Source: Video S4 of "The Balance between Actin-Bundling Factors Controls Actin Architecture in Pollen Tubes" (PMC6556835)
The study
The authors work with Arabidopsis pollen tubes and ask how different actin-bundling proteins, the fimbrin FIM5 and the LIM-domain proteins PLIM2a and PLIM2b, together affect actin bundles in the shank, the part of the tube behind the apical and subapical regions. They compare wild type with mutants lacking one or more of these proteins.

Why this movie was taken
It is one of a set of four live recordings, one each for wild type, fim5, fim5 plim2a plim2b and plim2a plim2b. This one shows the shank of a plim2a plim2b double mutant tube, which lacks PLIM2a and PLIM2b but still has FIM5. Actin filaments are labelled with Lifeact-EGFP (shown in grey; brighter means more label). Single panel, an enlarged part of one tube. Frames are 2 s apart, with a printed clock from 0 to 38 s. No scale bar is visible in the frames seen.

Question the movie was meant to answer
How are actin filaments and bundles arranged in the shank of this mutant, and how do their shape, direction and brightness behave over time?

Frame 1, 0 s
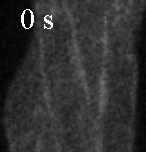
The shank of a pollen tube works as a transport corridor: actin bundles run along its length, and myosins carry organelles and vesicles on them, which drives streaming toward and away from the growing tip. In other work on pollen tubes, formins nucleate filaments, crosslinkers gather them into mostly parallel bundles, and severing proteins such as ADF/cofilin and villins help break them down. Fimbrin holds neighbouring filaments closely through two actin-binding domains on one molecule, whereas LIM proteins use their LIM domains to crosslink and stabilise filaments. This tube lacks PLIM2a and PLIM2b, so the movie probes how well FIM5, with whatever other bundlers remain, can keep cables thick, aligned and lasting.

At the start, the tube still builds long cables. Lifeact-EGFP marks about three main strands, roughly lengthwise. The strongest is nearly straight, a middle strand slants toward it as if to join it, and a thinner one runs on the other side, where the tube bulges. Label is uneven along each strand, so filament number probably varies, though strands dipping out of focus would look similar. The haze between them may be fine filaments, out-of-focus actin or unbound Lifeact. Bundling is therefore not abolished, but stability, turnover and the tip's direction cannot be judged from one frame.

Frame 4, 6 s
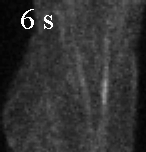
The tube's strands are diverging in fate within seconds: one bundle becomes denser while a thinner one is lost. The thin strand on the bulging side weakens by 2 s and can no longer be followed from 4 s, leaving only diffuse signal. Severing and disassembly of a lightly crosslinked bundle could do this, and so could streaming that sweeps it out of focus; no break is visible to decide.

The straight bundle instead gains Lifeact-EGFP along one mid-length stretch, which becomes narrower and, by 4 s, more than twice as bright over its surroundings. The stretch keeps its level along the tube but begins to shift sideways, slightly toward the near wall, from 2 s. Filaments there are probably packing together, perhaps through FIM5, although a cable moving into focus would also sharpen. Its upper end fades, so the gain is local.

The slanting bundle persists, and at 4 s it nearly reaches the straight one low in the shank. Higher up the gap is not closing, so no zippering is shown. Without PLIM2a and PLIM2b, then, some cables hold their alignment over 6 s, but not all stay visible.

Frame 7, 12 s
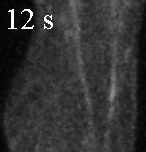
The two remaining cables are being remodelled in different ways. The straight bundle migrates sideways toward the near wall while the wall itself stays put, covering nearly a tenth of the tube's width over its middle length since 2 s, fastest from 8 to 12 s. Its lower end moves the same way but more slowly in those last seconds, so the cable now bows slightly. Cytoplasmic streaming and myosin-carried organelles probably push it. In other work, thinner bundles in the shank also undulate (PMC6321563), so bending alone does not point to the loss of PLIM2a and PLIM2b.

Its dense stretch lasts to 10 s, then by 12 s is somewhat dimmer, with its brightest point farther toward the lower end. Filaments may be sliding along the bundle or repacking, or the cable tilting in focus. The slanting bundle instead becomes a longer, more continuous line, mainly by gaining label at its upper end, possibly by annealing or recruiting filaments, or by settling into the focal plane. A faint short strand beside that upper end fades to a diffuse patch by 12 s.

The gap between the two cables widens at mid-length, so they are not zippering together.

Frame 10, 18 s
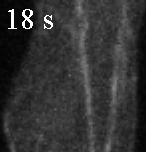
The tube is strengthening its slanting cable while the upper parts of both cables swing in the same direction. The slanting bundle's Lifeact-EGFP contrast rises by more than half along most of its length and it can be followed as one line through most of the shank by 18 s, so it has probably recruited filaments, though settling into focus would look similar. Its upper half moves toward the near wall, turning it to within about 6 degrees of the tube axis, while its lower end and the walls barely move. The straight bundle's upper end swings the same way and its lower end also keeps creeping toward the wall, while its middle nearly stops. A shared push from streaming could act on both upper parts, but only the slanting cable looks held at its lower end.

The straight bundle's dense stretch brightens again at 14 s and is weaker by 18 s, so its brightness fluctuates rather than declining steadily, while the cable's lower part becomes more continuous. Its upper part looks broader and split, perhaps as filaments splay or a second strand overlaps. Faint actin also lines the bulging wall from 16 s, possibly cortical. Without the two PLIMs, the tube can still build up and align a cable within seconds.

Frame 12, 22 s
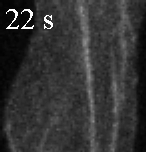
The straight cable is coming apart into separate strands while the slanting one consolidates. The splaying suspected at 18 s is now clearer: by 22 s the straight cable's upper half resolves into two nearly parallel strands that meet near its dense stretch, and the outer one forks again toward the near wall. Crosslinks between sub-bundles may be giving way, although two overlapping cables drifting apart would look the same. The outer strand continues the migration toward the near wall and the lower end follows it, while the inner strand's upper part stops and turns back toward the tube's middle, so the two separate by moving in opposite directions.

The slanting cable narrows at 20 s, then its upper part becomes brighter by 22 s, probably by packing or gaining filaments, or by coming into focus. On the bulging side, an oblique strand becomes clear at 20 s, rising from the base of the bulge, and reaches farther up at 22 s. Growth or delivery by streaming along its own length could explain it. Without the PLIMs, bundling and splitting thus occur side by side.

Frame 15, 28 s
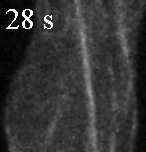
The former straight cable has now separated into two strands with opposite fates. The outer strand gains Lifeact-EGFP in its upper half by 26 s, and by 28 s its mid-length has swung out to bow along the near wall, no longer meeting the inner strand. The inner strand, which held the dense stretch, dims from 24 s and is reduced to short, dim segments by 28 s. Loss of crosslinks followed by severing would explain this, with some filaments perhaps passing to the outer strand; parts of the inner strand dipping out of focus could look similar.

The slanting cable stays continuous, and its lower half becomes thicker and brighter by 28 s. Its upper end swings slightly back toward the bulging side, but it remains much closer to the tube axis than at the start. The oblique strand on that side persists and becomes denser. Its middle keeps its place across the tube while its lower end shifts a little inward and leaves the base of the bulge, which fits a small bundle sliding along its own length, or growing above and shortening below. One FIM5-containing cable probably thus lasts while its neighbour falls apart.

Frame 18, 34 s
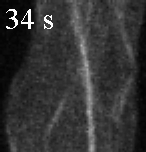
The tube is now folding the outer strand sharply. Its bow along the near wall tightens from 30 s, and by 34 s it forms a V with its apex at the wall and its lower arm angled inward, probably because a thin bundle buckles under load. Myosin pulling or streaming could compress a strand held at its ends. Alternatively, something unlabelled may push it outward: the cytoplasm enclosed between the V and the slanting cable loses about a fifth of its haze over these seconds, more than the neighbouring cytoplasm, as if an organelle or vacuole were moving in. Loss of fine actin there would look the same. Label is weak at the apex, so it may have broken there or left focus.

The inner strand's last segments fade, but at 30 s faint label bridges its lower remnant to the outer strand, and the V's lower arm then holds two short, nearly parallel strands. One may be a captured remnant, so the inner strand need not have been wholly disassembled.

The slanting cable stays continuous and its lower third gains about half again in brightness at nearly constant width, probably by adding filaments. Its uppermost part roughly doubles in width at 32 and 34 s, perhaps as a sub-bundle splays or another strand overlaps. The oblique strand sharpens, and its upper end extends toward that cable; no junction is visible yet.

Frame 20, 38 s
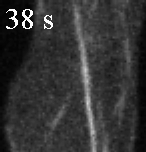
The tube ends the movie by strengthening its slanting cable while the bent outer strand relaxes. The cable's splayed upper part narrows again by 36 s, and by 38 s the cable runs almost straight through the shank with its strongest label yet, brighter along its middle and lower parts but no wider. FIM5 or other crosslinkers may have repacked it and added filaments, tension may have pulled it straight, or it may have settled into focus. The walls stay equally sharp, so a refocus of the whole field is unlikely.

The V opens into a shallower bow and its apex moves off the near wall, so whatever force bent it has probably eased. The zone enclosed by the bow remains poor in label. Faint label rounding the bend at 36 s argues against a complete break at 34 s, although the strand stays patchy and its lower end forked.

The oblique strand persists at unchanged brightness; its faint lower tail flickers, and its upper end still stops short of the cable. Beside the cable's lower part, a nearly parallel strand emerges by 38 s, newly assembled, peeled off or carried into focus. Without the two PLIMs, one cable lasts and grows while thinner bundles bend, split and fade.

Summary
The pollen tube shank keeps actin bundles as tracks for myosin-driven transport, and crosslinkers, severing and mechanical force continually reshape them. Without PLIM2a and PLIM2b, this tube still held three roughly lengthwise strands at 0 s. The thin strand beside the bulging wall could not be followed from 4 s. The straight cable gained a dense stretch, migrated toward the near wall from 2 s, by about a tenth of the tube's width, and resolved into two strands by 22 s. The inner one was reduced to segments by 28 s. The outer one bowed along the wall, folded into a V by 34 s and partly reopened by 38 s, so it was bent rather than clearly broken. A zone poor in label opened inside that fold.

The slanting cable instead became more continuous from 12 s and about three times brighter over its surroundings between 10 and 38 s, with little change in width. An oblique strand became clear near 20 s, extended along its own length toward that cable and stopped short of it. FIM5 and other remaining bundlers probably maintain the lasting cable, but focus changes of single strands could explain some of the gains and losses.

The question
In this tube, actin forms a few mostly lengthwise bundles of unequal thickness (0, 12 s), plus an oblique strand (20–38 s). One cable persists for all 38 s, brightening and swinging only modestly. Others drift, split, fade or fold (12, 22, 28, 34 s), and their Lifeact-EGFP signal changes within seconds. Bundling and alignment therefore survive loss of both PLIMs.

The companion recordings, one tube each and matched to genotype only by file order, help to place this. In the wild-type file, bundles lie close to the axis (median angle about 4 degrees, against about 8 here), and two thick ones draw together over some 30 s while shifting sideways by about a tenth of the tube's width. Sideways movement and rebundling are thus not special to this mutant, and this tube does not have fewer strands. No sharp fold like the V was seen there. In the fim5 file, bundles are short, curved and often steeply tilted (median about 47 degrees), unlike here. The triple-mutant file keeps lengthwise bundles (about 8 degrees) that merge and brighten, so a lasting cable need not depend on FIM5; PLIM2c, for one, is also expressed in pollen (PMC6321563). Single tubes in one focal plane cannot show whether bundles here are thinner or shorter-lived than normal, and FIM5 itself is not labelled.

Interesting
1. One cable strengthens while its neighbour fragments (22–38 s). Bundles may compete for filaments or crosslinkers, or filaments may transfer between them. I am confident of the brightening, since the walls stay equally sharp and the haze does not rise, but not of any link between the two. Fast volumetric imaging with summed Lifeact-EGFP, plus tagged FIM5, would test it.

2. The upper parts of both cables swing the same way while the walls stay still (14–18 s), and the outer strand later folds around a zone poor in label and reopens. Streaming, myosin forces or a passing organelle could drive this. I am fairly confident of the movement, but not of its cause. Tracking organelles and the vacuole alongside actin, and repeating with myosin inhibited or in myosin mutants, would test it.

3. The oblique strand rises from the base of the tube's bulge, tilted away from the axis, and advances along its own length with little sideways drift. Wider cytoplasm may disturb alignment there, and the strand may be a bundle awaiting capture. Confidence is low, from one tube. Comparing bundle angles in bulged and straight regions across genotypes, with longer recordings to look for merging, would test it.

